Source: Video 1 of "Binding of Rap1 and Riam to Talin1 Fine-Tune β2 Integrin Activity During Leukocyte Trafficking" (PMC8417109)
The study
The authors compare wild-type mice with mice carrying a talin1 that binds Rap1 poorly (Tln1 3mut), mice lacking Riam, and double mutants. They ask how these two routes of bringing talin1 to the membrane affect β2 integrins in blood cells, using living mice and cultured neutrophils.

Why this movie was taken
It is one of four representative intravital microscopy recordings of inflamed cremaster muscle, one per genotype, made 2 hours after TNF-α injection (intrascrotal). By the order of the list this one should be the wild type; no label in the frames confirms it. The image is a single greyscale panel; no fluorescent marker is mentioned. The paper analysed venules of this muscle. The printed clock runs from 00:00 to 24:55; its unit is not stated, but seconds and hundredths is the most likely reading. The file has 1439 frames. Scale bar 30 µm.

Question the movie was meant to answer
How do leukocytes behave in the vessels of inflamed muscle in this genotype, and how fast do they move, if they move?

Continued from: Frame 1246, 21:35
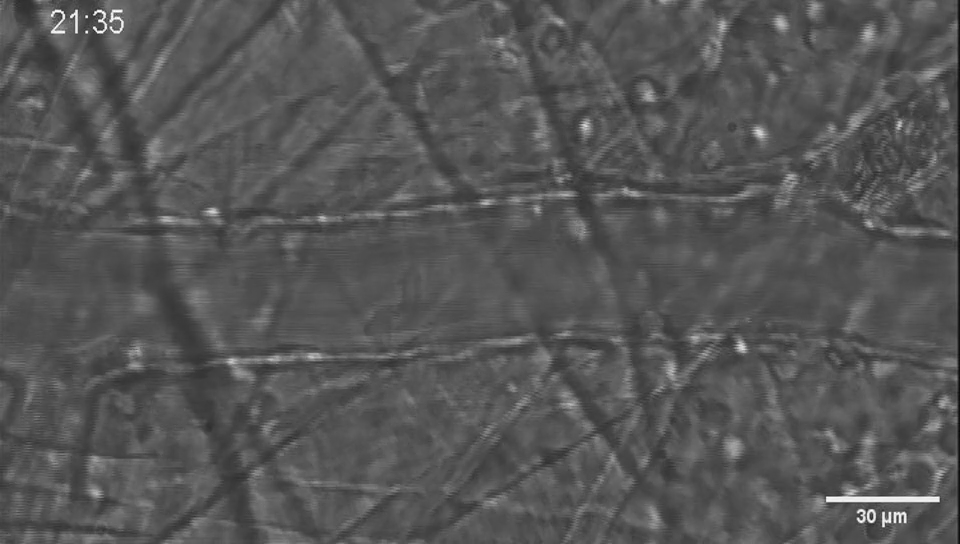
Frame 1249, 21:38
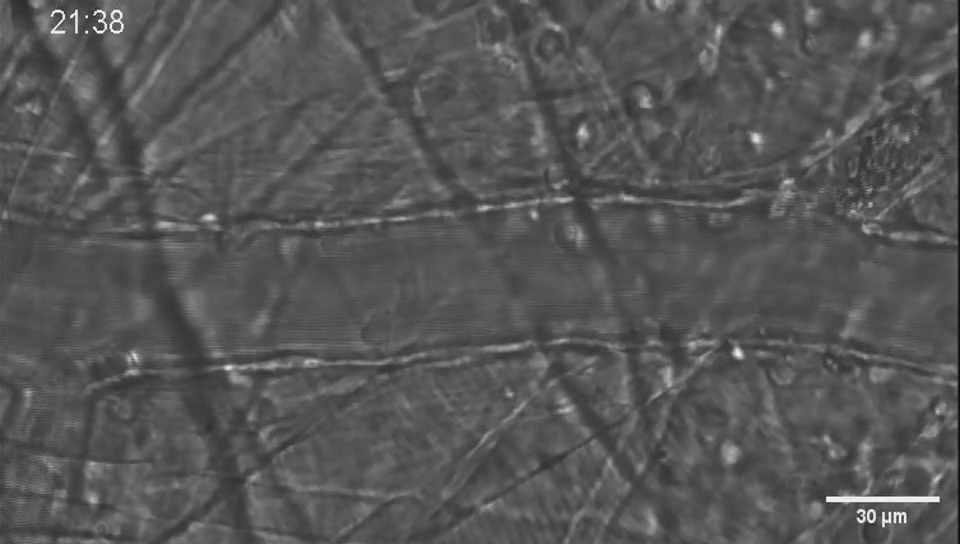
The leukocyte candidate near the upper wall is still attached: its rounded outline, about 7–8 µm across, returns around the same bright spot beside the crossing fibre as the comb-like distortion eases. Its fading at 21:35 was therefore tissue movement, not release. The body has stayed beside this fibre since at least 15:36 while other cells rolled past, which fits β2 integrin-held arrest, although no integrin is visible here.

The rolling cell inside the lower wall is hard to outline against the dark tissue there. At its earlier pace it should advance only about 0.6 µm in three clock units, less than the 1–2 µm shift shared by the walls and wall spots. This interval therefore cannot show whether it kept moving, stopped or left.

A faint rounded outline also shows in the lumen nearer the side junction, close to the lower wall. It lies where a fixed outline appeared earlier whenever this depth was in focus, so it is neither the travelling cell nor a new arrival. It may be an arrested leukocyte or an endothelial nucleus. Lumen width holds.

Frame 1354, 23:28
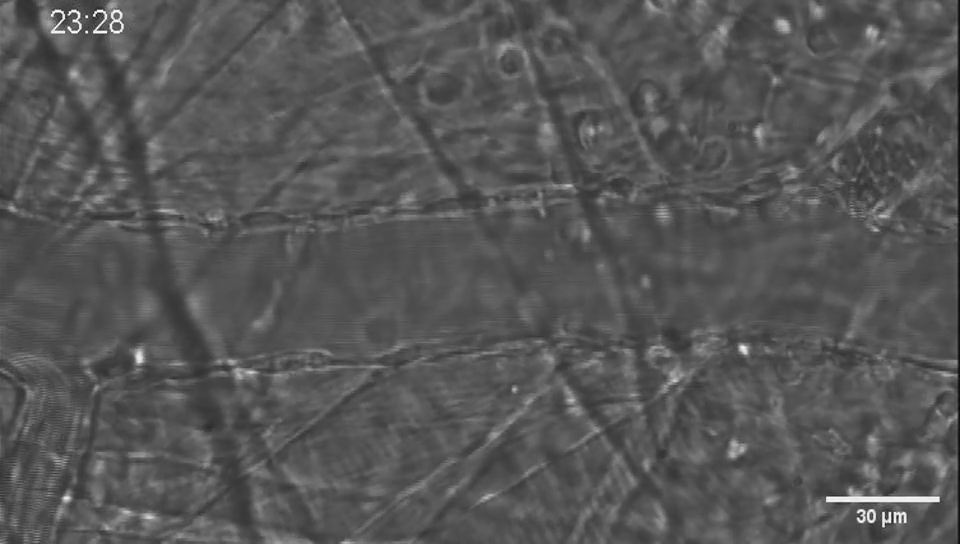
The leukocyte on the lower wall keeps rolling toward the side junction. Its rounded outline advances about 25 µm between 21:38 and 23:28, or 0.23 µm per clock unit, and shows as a compact pale body near 22:50 when focus moves away. It is then followed again as a ring on the wall at 23:09 and 23:28, so it did not stop or leave. At 25 units per second this is nearly 6 µm/s, close to its earlier pace, so its bonds neither strengthen to arrest nor fail during this stretch. A slower cell just under the upper wall also moves on until blur hides it.

The body near the upper wall beside the crossing fibre keeps its place, consistent with β2 integrin-held arrest, so stationary and rolling cells share this venule. The outline nearer the side junction also lies at the same place at 23:28.

Both walls turn beaded and rounded bodies emerge at the lower wall as focus changes, so these are not new arrests. Lumen width holds near 38 µm.

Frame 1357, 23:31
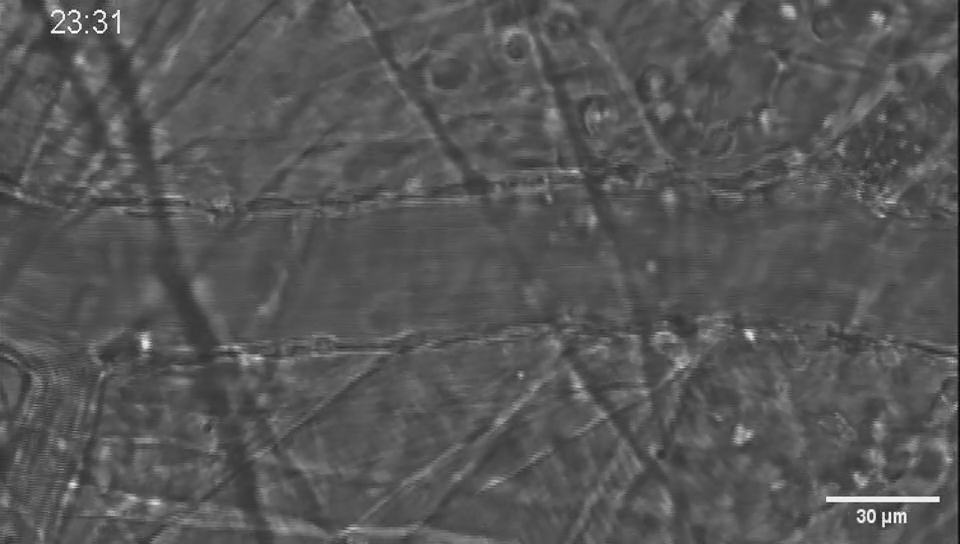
The muscle gives a larger jerk, about 4 µm and mostly across the venule's axis, and carries the vessel and its attached cells with it. The junction-wall body, the bright wall spots, the crossing fibres and the rounded cells outside the vessel all shift by the same amount. The lumen stays near its earlier width, so this is tissue movement, probably a twitch or breath, rather than a change in vessel tone.

The leukocyte candidate near the upper wall and the faint outline near the lower wall keep their places relative to the fibres, as far as comb-like distortion allows, so no release is shown. The rolling leukocyte is still on the lower wall and moves with the tissue; its own expected advance of about 0.6 µm is hidden by this shift. That it stays on the wall through the jerk suggests that its bonds survive such a disturbance.

The distortion now reaches both walls and the upper-right grains, so their changed texture here cannot be read as red-cell flow.

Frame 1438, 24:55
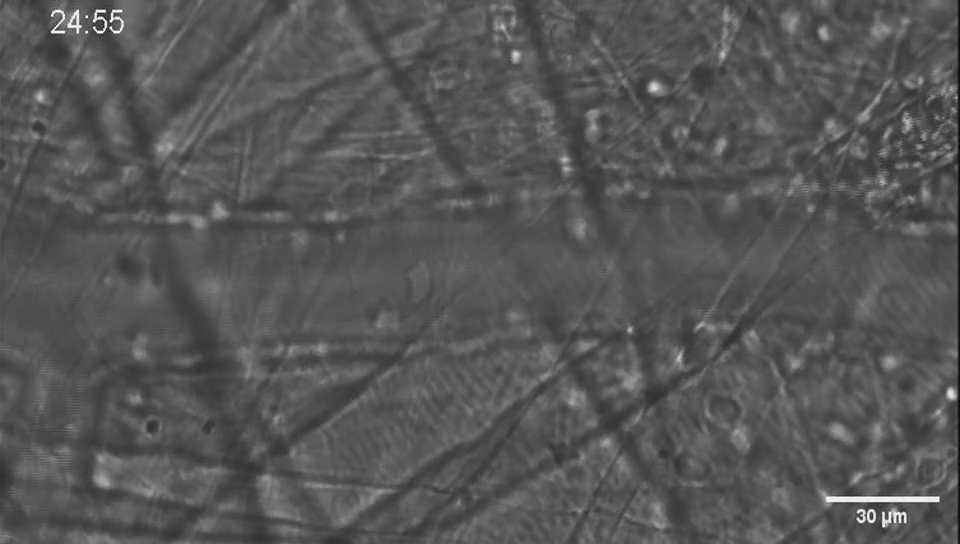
The venule ends the recording with leukocytes still rolling and others still in place, while the focal plane sweeps through the muscle. The cell on the lower wall advances about another 13 µm to 24:55, more slowly than before at about 0.14 µm per clock unit. The slow cell on the upper wall creeps on by about 5 µm. The bright junction-wall body dims at clock 23:47, returns in place by 24:12 and softens again by 24:43, so its fading is not release. At 24:12 the lumen is still about 37 µm wide, so no dilation or constriction shows.

By 24:55 a rounded outline in mid-vessel and dark bodies beside the thick fibre come into view. They sharpen with new fibres, so they probably lie near one face of the venule and are leukocytes or endothelial nuclei, not new arrests. The bright spot near the upper wall persists in place.

Overall, leukocytes roll toward the side junction throughout, most at about 1–6 µm/s if the clock runs at 25 units per second, with a few passing much faster, beside bodies that never move. That is slow rolling as expected in TNF-α-inflamed venules; its dependence on talin1 and β2 integrins needs the other genotypes.

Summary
TNF-α-inflamed endothelium captures leukocytes through selectins, and talin1-activated β2 integrins then slow and stop them. None of these molecules is visible here, but their expected outcome is: leukocytes roll through this venule from the first frames to the last, all toward the side junction. The bulk blood moved too fast for single cells to resolve, and the lumen stayed about 35–38 µm wide whenever both walls were sharp. One cell ran 90 µm along the lower wall by 02:05, while another braked beside the thick fibre by 04:40. A cell entering at 10:23 slowed roughly sevenfold by 11:38, and one ran about 130 µm from 14:27 to 17:22, then braked. A large cell rolled along the lower wall from 15:36 to the end, about 115 µm in all, and another crept along the upper wall for most of the movie. Other bodies never moved: the junction-wall body, pale ovals near it and one beside the upper wall, clear from at least 15:36. They vanished and returned in place as focus shifted, so their loss was not release; some may be endothelial nuclei or perivascular cells. Red cells in the upper-right branch drained slowly into the venule. Twitches or breathing moved the whole muscle repeatedly, most strongly at 23:31. No leukocyte was seen crossing the wall.

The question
The movie answers this largely. Leukocytes mainly roll slowly, a few pass much faster, and some bodies stay put. Seventeen slower tracks averaged 0.04–0.26 µm per clock unit, with a median near 0.13. The clock most likely counts video frames at 25 per second, so the movie lasts one minute: the fast cell near 21:25 is displaced within single exposures by the amount this predicts, and minutes:seconds is ruled out if the camera was standard video. The slow cells then move at about 1–6 µm/s, median about 3 µm/s, and the fast ones average about 18–65 µm/s. In other work wild-type leukocytes averaged 3.8 µm/s in this model [PMC4411303]. The tracks were picked because they could be followed, so they are not a population average. The fixed bodies last as long as they stay in view, consistent with firm adhesion, but not all can be told from wall cells. The wild-type identity is inferred, and talin1 or integrin dependence requires comparison with the other genotypes.

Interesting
First, cells brake and speed up within a single run, as at 10:23–11:38 and 14:27–17:22, while neighbours stay slow. Their integrin activation, or local ligand density, may differ. I am sure of the speed changes, but not of their cause. Labelled neutrophils, ICAM-1 staining, and LFA-1 or Mac-1 blockade would test this.

Second, red cells in the upper-right branch stay resolvable and drift toward the venule while the main stream looks streaked. This slow inflow could lower shear and favour capture just downstream, where the braking cell entered. Slow flow is well supported; the consequence is speculation. Fluorescent beads could map velocity against capture sites.

Third, rounded bodies about 8–9 µm across lie outside the vessel and show no net migration. One minute is too short to expect much, so they could be emigrated neutrophils or resident cells. I am unsure, since several were present from the start. A longer recording with Ly6G and macrophage or mast-cell labels, and unstimulated muscle as a control, would distinguish them.

